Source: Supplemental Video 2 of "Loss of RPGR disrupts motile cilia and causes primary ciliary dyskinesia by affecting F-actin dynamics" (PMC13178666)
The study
The authors grow human airway multiciliated cells at an air-liquid interface, from patients with RPGR variants and from control cells in which RPGR is knocked out by CRISPR, and examine their motile cilia. RPGR is a gene linked to retinitis pigmentosa and to primary ciliary dyskinesia.

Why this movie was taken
It is part of the live imaging of cilia in the knockout cells. Six greyscale panels: top row control (CTRL), bottom row RPGR-KO; columns are three biological replicates, HNC #1 (human nasal cells), HBEC #1 and HBEC #2 (human bronchial epithelial cells). The knockouts are edited cell pools made with two guide RNAs, not clonal lines. For live imaging the paper describes staining the culture filter with wheat germ agglutinin-Alexa Fluor 488, which marks the highly glycosylated motile cilia, and using an inverted fluorescence microscope; this is assumed to apply here. The movie has 301 frames; frame interval, playback speed and scale are not given, and no clock or scale bar is visible.

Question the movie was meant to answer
How do the cilia move in control and RPGR-KO cells, and does this differ between conditions, replicates or individual cells?

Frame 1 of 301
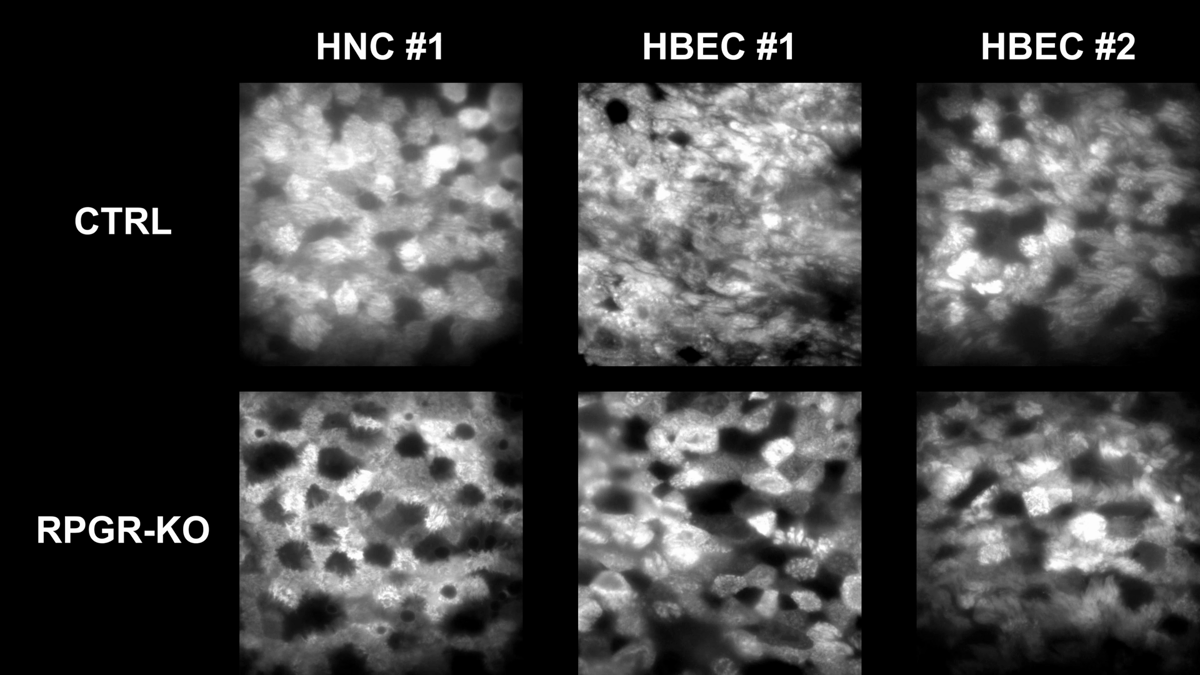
Six cultured human airway epithelia are viewed here, where multiciliated cells sit among non-ciliated neighbours. Each multiciliated cell normally carries a few hundred motile cilia, whose dynein motors slide microtubule doublets to make them bend. When cilia share a beat direction and neighbouring cells coordinate, they propel mucus across the tissue. RPGR is known from other work to sit at the transition zone, the gate at the ciliary base; the experiment asks whether losing it changes the beat. Because the knockouts are edited pools, unedited or partly functional cells may lie beside null ones.

All six cultures have made cilia: wheat germ agglutinin, binding their sugar-rich surface, outlines ciliated apical surfaces, while the dark gaps are probably non-ciliated cells or areas out of focus. Control HBEC #1 bears a nearly continuous carpet of cilia lying in similarly oriented streaks, suggesting shared alignment; control HNC #1 and HBEC #2 show more rounded tufts. In the knockouts, ciliated cells persist, but gaps are prominent in HNC #1 and HBEC #1, and some HBEC #1 cells show separate, speckled tufts or clumps. Donor, cell density or focal height could explain these differences, and one frame cannot show which cilia are beating.

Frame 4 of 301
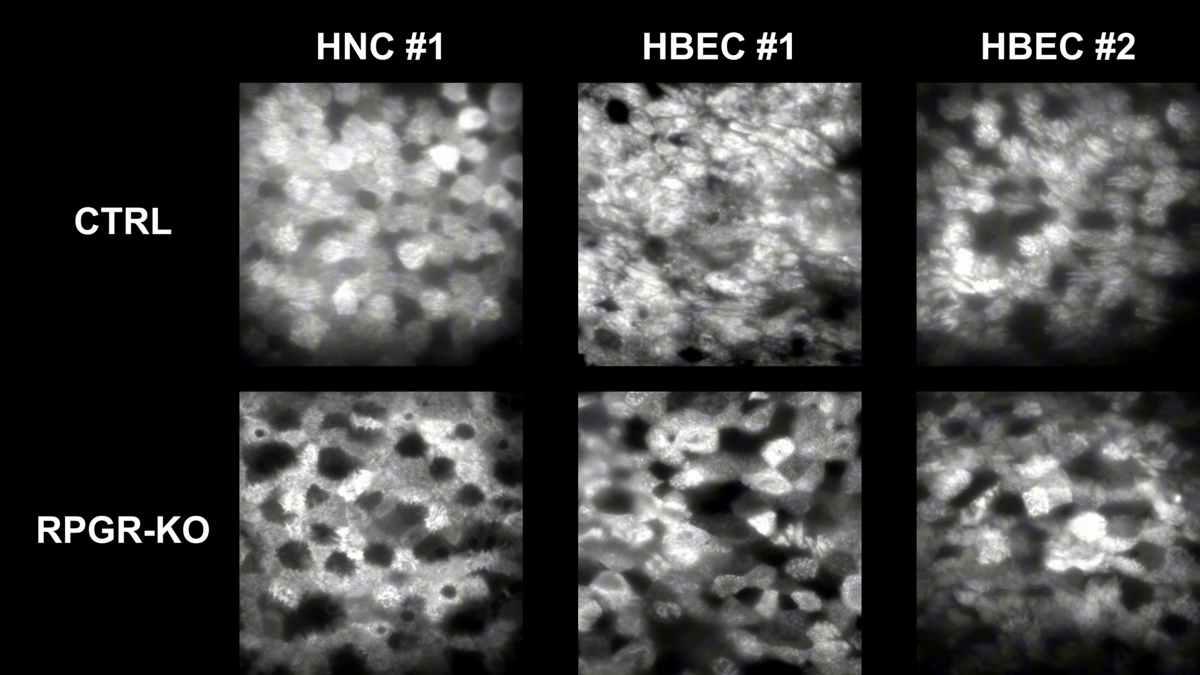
Cilia in all three control cultures are beating: the wheat germ agglutinin-stained shafts change position while the cells beneath stay put. Control HBEC #1 moves most, its streaks and bright patches rearranging across nearly the whole carpet around fixed dark gaps, so this is bending of cilia rather than drift of the epithelium. Tufts in control HNC #1 and HBEC #2 also change shape and brightness, probably as dynein-driven strokes swing cilia through the focal plane.

The knockouts are uneven. HNC #1 keeps almost the same ciliary texture, suggesting immotile cilia or strokes too small to resolve. Most HBEC #1 cells also hold still, but two groups move: the striped tuft beside a bright, static cell loses its stripes, and across the field a row of tufts next to the largest bright cell changes outline, so these bundles are moving rather than fixed clumps. HBEC #2 shifts more widely around some nearly unchanged bright cells. Mixed editing could produce this mosaic, but so could variable effects of RPGR loss. Three frame intervals cannot give beat frequency.

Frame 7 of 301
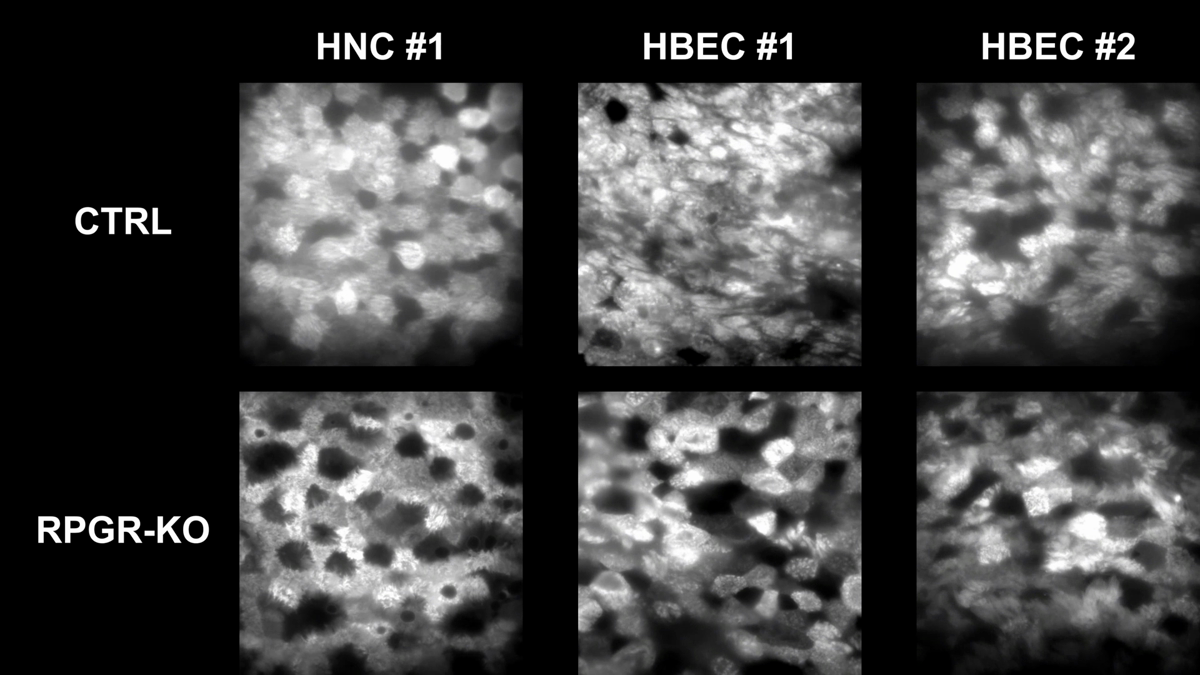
Control cilia pass through most of one stroke and begin to return. In HBEC #1 the slanted streaks lengthen, and the gap near the carpet's lower edge opens as neighbouring shafts swing off it, while the sharp-edged gap in the opposite corner stays fixed. Yet the carpet now resembles its arrangement six frames ago more than the one three frames ago, and the HBEC #2 tufts do so more clearly. One beat therefore probably takes only about six or seven frames, with the middle view near the opposite phase. Shafts that lean over would look longer from above, so many cilia are probably bending in similar directions, which supports shared alignment but not yet an ordered metachronal wave. Control HNC #1 changes less.

Knockout HNC #1 again keeps its fine texture, strengthening the case for little or no beating. In knockout HBEC #1, most cells hold still while the striped tuft and the row of tufts across the field shift their bundles. In knockout HBEC #2, cilia below the bright, static cells still move, so RPGR editing has not stopped every cell.

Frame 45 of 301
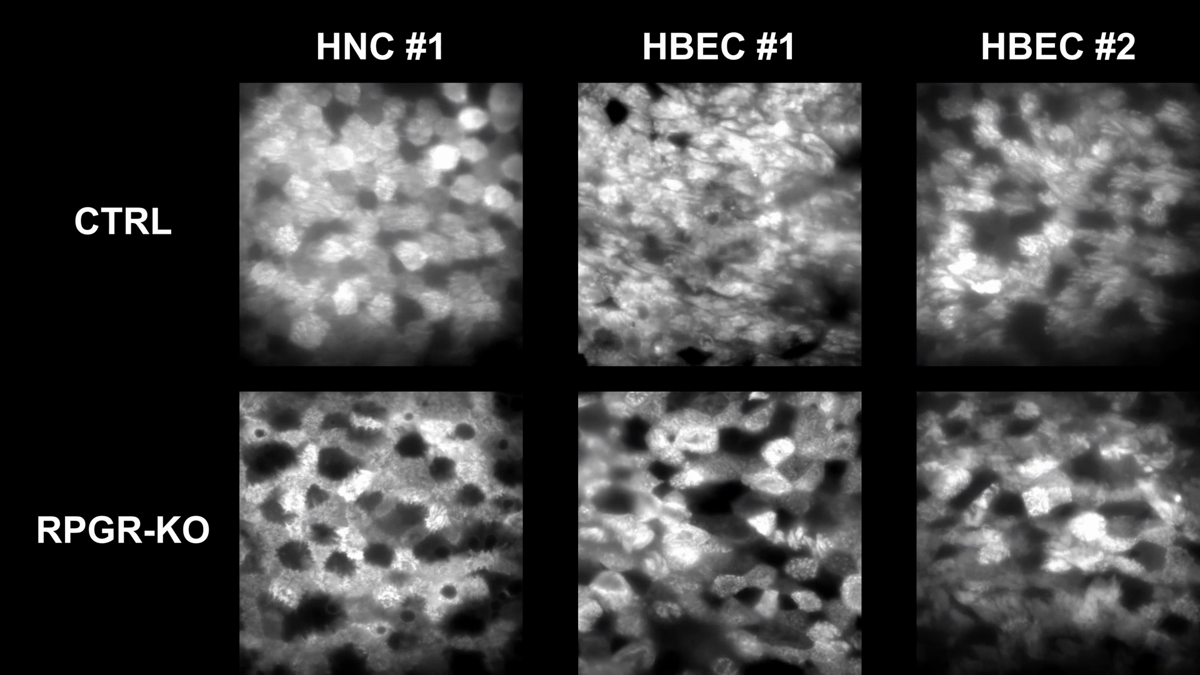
Control cilia keep beating over this longer stretch, through about six strokes rather than a one-way shift. Control HBEC #2 tufts return to similar shapes about every six frames, and much of the HBEC #1 carpet does so every six to eight, its slanted streaks regrouping while the sharp-edged gaps stay put. In control HNC #1 the motion is smaller, but a bright cell among the rounded cells near the edge throws out a ciliary tail about every six frames, as expected of a beating tuft.

Knockout HNC #1 cilia keep the same fine texture, which makes a slow, full-sized stroke unlikely; a small, stiff vibration could still escape notice. In knockout HBEC #1, the striped tuft beside the bright triangular cell beats regularly but takes about 15 frames per cycle, while the outermost tuft in the row across the field takes about seven; most other cells hold still. Knockout HBEC #2 cilia beat above and below the fixed bright cells, some about every four frames. These cell-to-cell differences fit mixed editing or variable RPGR dependence; the movie cannot separate them.

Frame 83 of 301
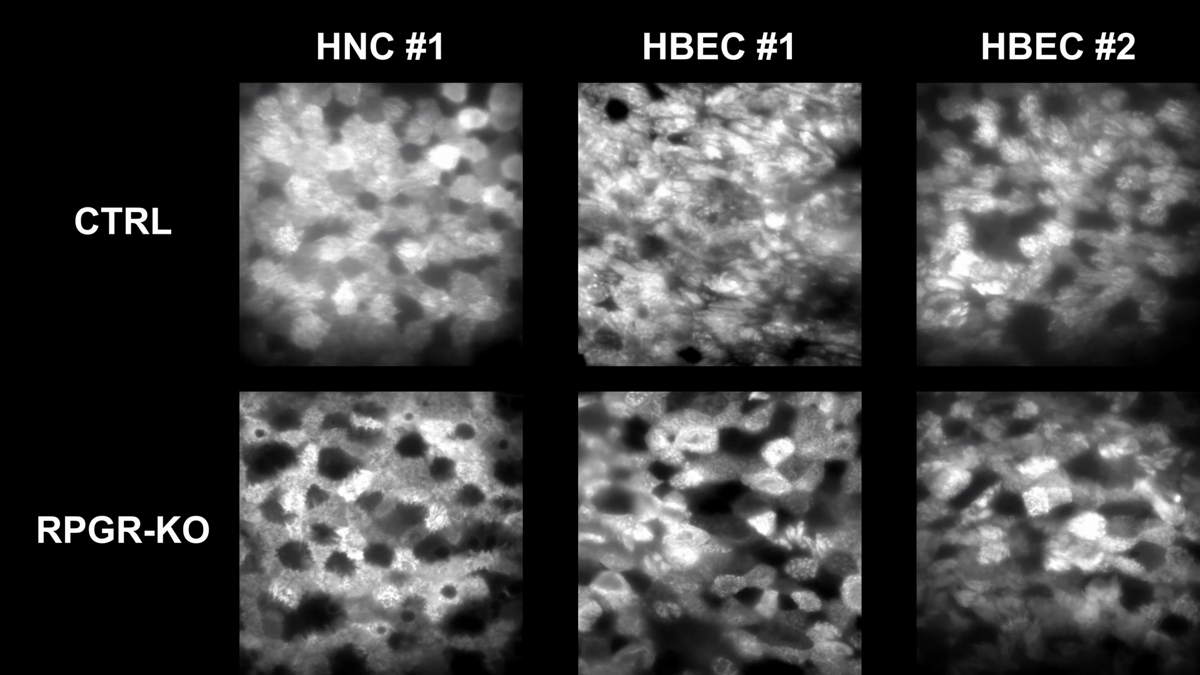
Control cilia are beating in cycles whose length differs across the tissue. In control HBEC #1, the dark patch left of centre widens and partly fills about every eight frames, whereas the small triangular gap at the lower left clears only about every 13. Similar arrangements about 25 frames apart therefore span three strokes of one region and two of the other. Fine dots in the lower carpet, probably upright cilia seen end-on, appear, fade and reappear. Control HBEC #2 tufts go from smeared to compact and striped, another phase of their six-frame stroke; control HNC #1 changes less.

Knockout HNC #1 cilia still show no resolvable stroke. In knockout HBEC #1, the striped tuft's bundles splay apart again in their slow cycle, and the row of tufts across the field beats about twice as fast; most other cells stay still. In knockout HBEC #2, the bright cells stay in place but some of their ciliary outlines shift, so calling them static was too strong: their cilia may move weakly, or be displaced by beating neighbours.

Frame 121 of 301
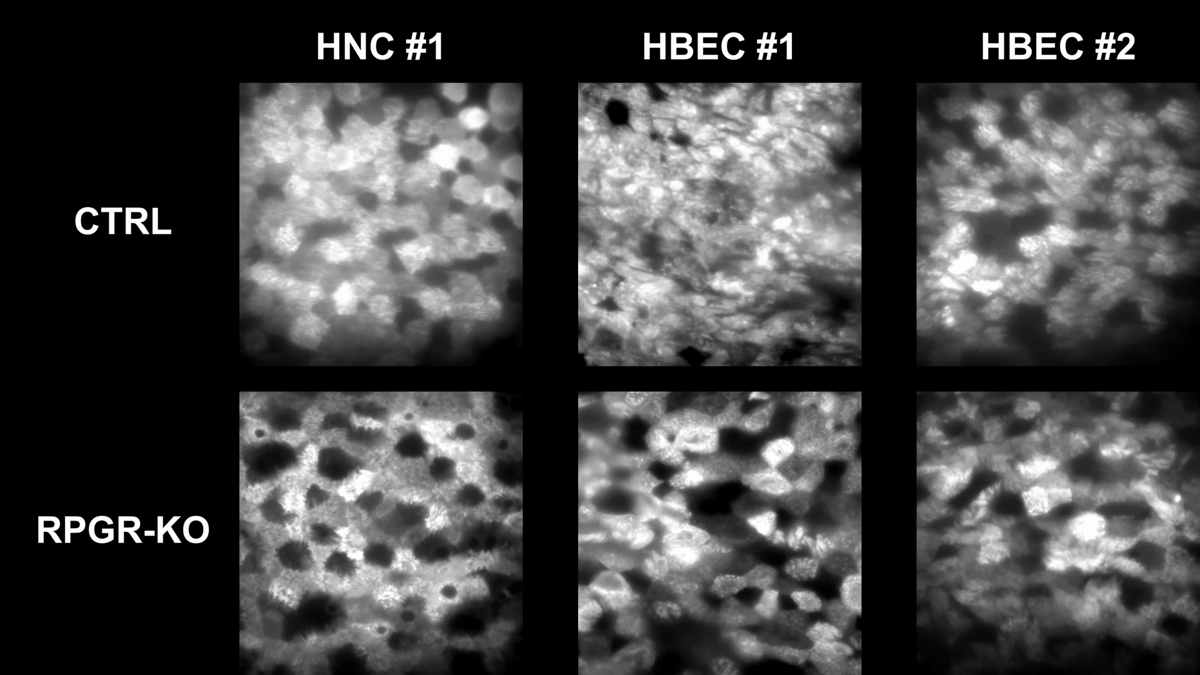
Control HBEC #1 cilia keep beating, but the carpet does not move as one unit. The dark patch left of centre fills and reopens about every eight frames, out of step with the small triangle at the lower left and with the lower-right gap, where long shafts repeatedly sweep over and withdraw. These neighbouring regions thus beat at different rates, so their phases must drift. In control HNC #1, central tufts smear and lengthen in a slower rhythm of about 12 frames, while the bright cell among the rounded cells at its upper right extends a ciliary tail about every six, so these rounded cells include beating ones even though poor focus hides detail.

Knockout HNC #1 still shows no resolvable stroke. In knockout HBEC #1, the striped tuft's bundles swing apart and then close up once per 15 frames or so, and the row of tufts across the field keeps its faster beat among mostly still cells. Knockout HBEC #2 is more active than the lower region alone suggested: upper-right cilia become streaked about every four frames, and the edges of the bright central cells shift, through their own cilia or displacement by neighbours.

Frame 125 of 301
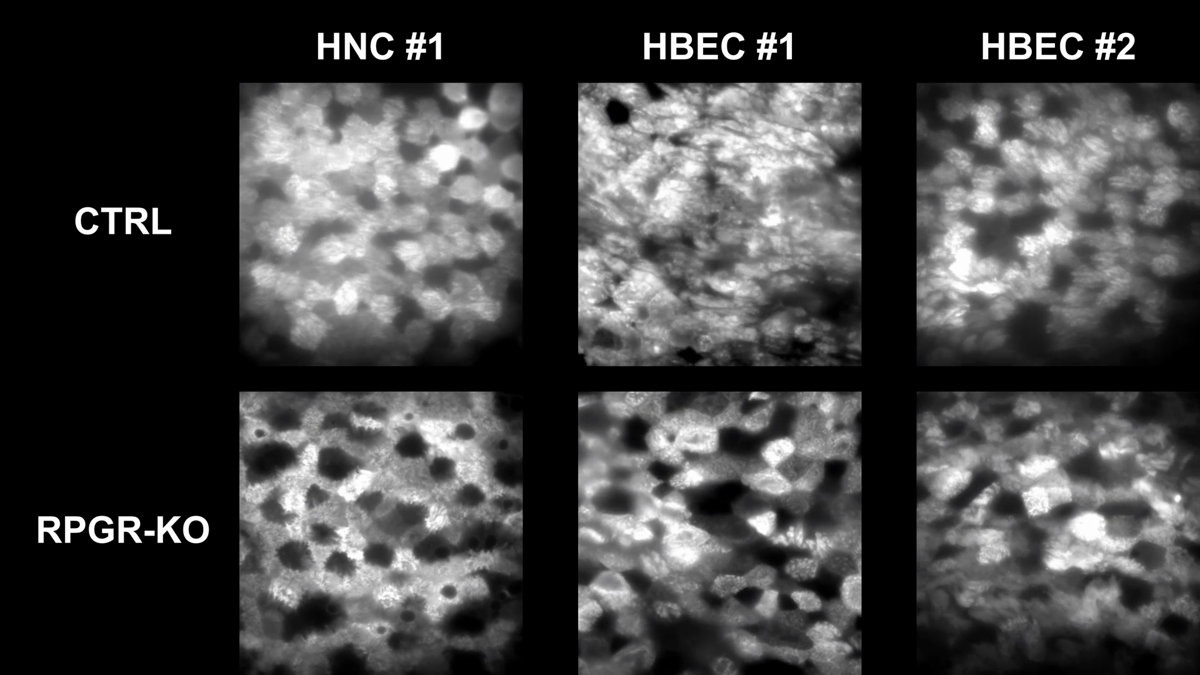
Control HBEC #1 cilia uncover two parts of the carpet together over these few frames. Long shafts draw back from the lower-right gap, leaving it wider, and the dark patch left of centre also deepens and spreads, while shafts sweep over the small triangle at the lower left. Neighbouring fields can thus move in step or against each other, and with no traceable travelling front this does not establish a metachronal wave. Control HBEC #2 and central HNC #1 tufts draw in from smeared to compact, probably as bent shafts straighten; the bright HNC #1 cell at the upper right reshapes its ciliary fringe.

Knockout HNC #1 remains without a resolvable stroke. In knockout HBEC #1, the striped tuft's closed, tilted bundles separate again. This takes four frames, yet in earlier cycles the tuft needed about 15 frames to return, roughly twice the usual cycle in the matching control, so its beat appears slow if both were filmed at the same rate. The row of tufts across the field moves faster. In knockout HBEC #2, upper-right streaks shorten and the outlines of the bright central cells shift slightly, consistent with repeated movement rather than drift.

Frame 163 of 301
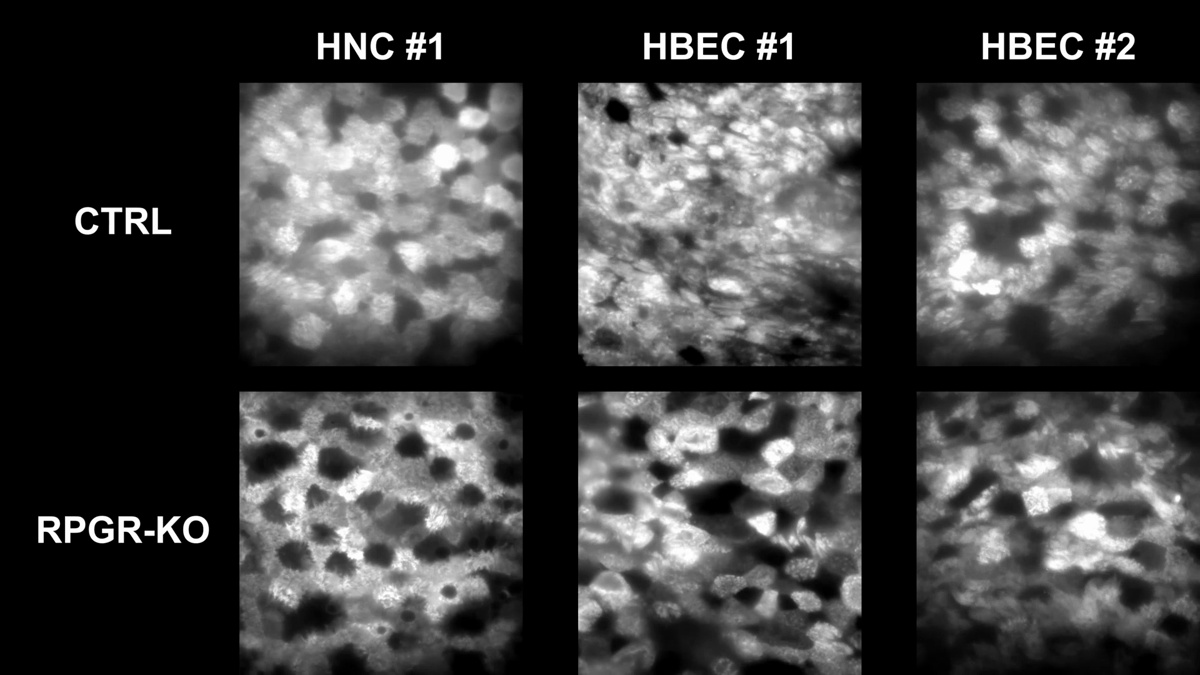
Control HBEC #1 cilia run through repeated strokes, with separate parts of the carpet keeping different rhythms. The small triangular gap at the lower left is covered and cleared about every 13 frames, whereas much of the carpet, including the patch left of centre, cycles in about six to nine. Long shafts sweep over the lower-right gap and withdraw, sometimes with the triangle and sometimes against it, so the two are not locked in opposite phase. Views about 25 frames apart look alike because they span two or three strokes.

Control HBEC #2 tufts lengthen into streaks and central HNC #1 tufts flatten, probably as their shafts bend over.

Knockout HNC #1 cilia again show no resolvable stroke. In knockout HBEC #1, the striped tuft completes two slow cycles and ends with its outer bundle leaning away from the others, while the outermost tuft of the row across the field completes about five strokes; most other cells stay still. In knockout HBEC #2, upper-right cilia keep becoming streaked about every four frames while the bright central cells hold their places, so motility persists patchily.

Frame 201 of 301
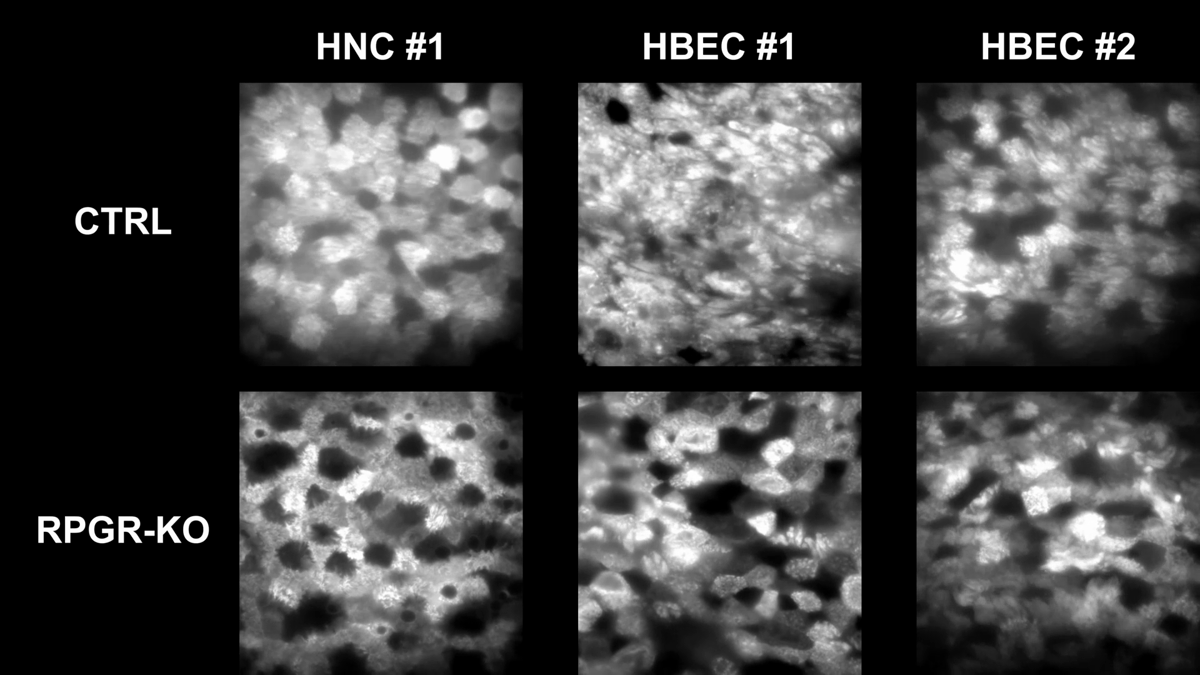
Control HBEC #1 cilia complete several more strokes. The triangular gap at the lower left clears about every 13 frames, and the lower-right gap, crossed by long shafts at first, opens and is swept over on a faster, less regular schedule. The two show no fixed phase offset, as expected if neighbouring patches of cilia beat at their own rates and are only weakly coupled through the fluid.

In control HBEC #2, many tufts shorten into compact, striped bundles while bright cells at the lower left smear into streaks, so cells within one field are at different stroke phases. In control HNC #1, central tufts reshape and the bright upper-right cell keeps extending its ciliary tail about every six frames, showing sustained beating there.

Knockout HNC #1 cilia still show no resolvable stroke. In knockout HBEC #1, the striped tuft's bundles separate again in their 15-frame cycle, and the row of tufts across the field also keeps beating, so motility is sustained in at least two groups of cells. In knockout HBEC #2, upper-right streaks shorten and the edges of the bright central cells shift, showing continued, patchy movement.

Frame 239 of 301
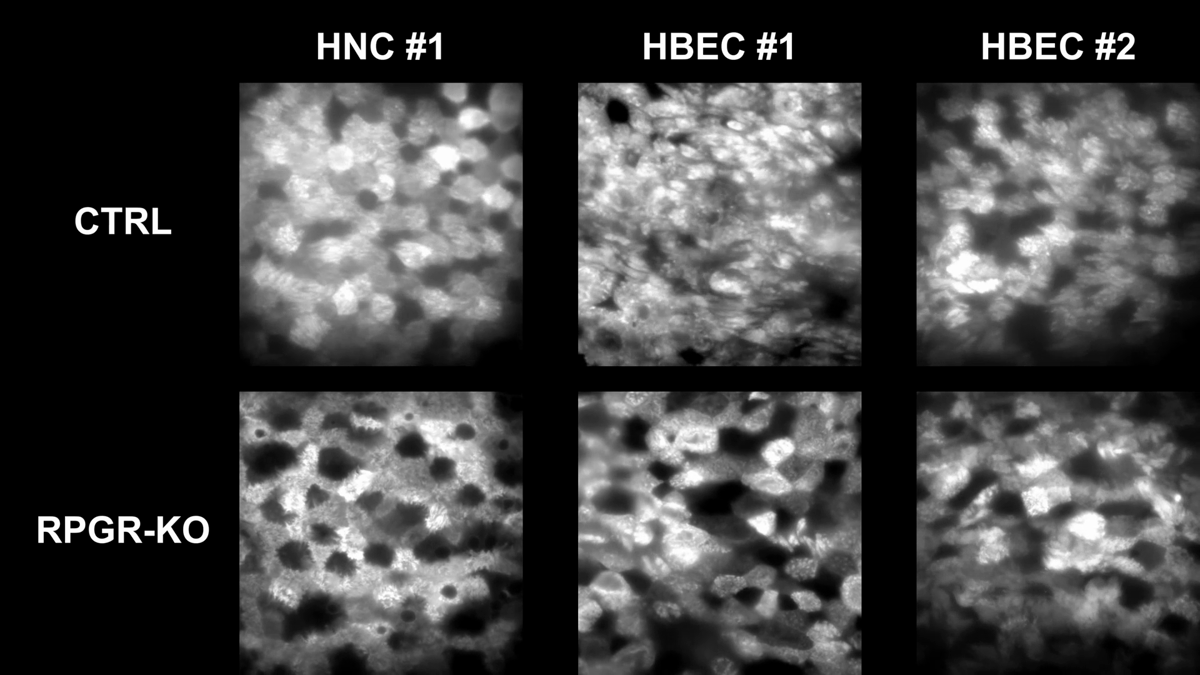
Control cilia keep cycling, and neighbouring regions of HBEC #1 keep no strict phase relationship. Shafts covering the lower-left triangular gap withdraw and return, usually in about 13 frames but here with one shorter interval of about eight, while long shafts sweep the edge of the lower-right gap independently. Shafts a few cilia apart move together, but those about a cell width apart have mostly lost a common rhythm. Coordination is therefore local, and differing beat rates are enough to make phases drift.

In control HBEC #2, bright lower-left cells regather from streaks into rounded tufts. In control HNC #1, central tufts reshape and the bright upper-right cell continues its roughly six-frame beat.

Knockout HNC #1 still shows no resolvable stroke. In knockout HBEC #1, the striped tuft's outer bundle again leans away from the others, and the row of tufts across the field beats faster, among mostly still neighbours. In knockout HBEC #2, upper-right cilia become streaked and the edges of the bright central cells shift. The persistent mosaic shows that the edited cultures retain some motility, without revealing which cells lack functional RPGR.

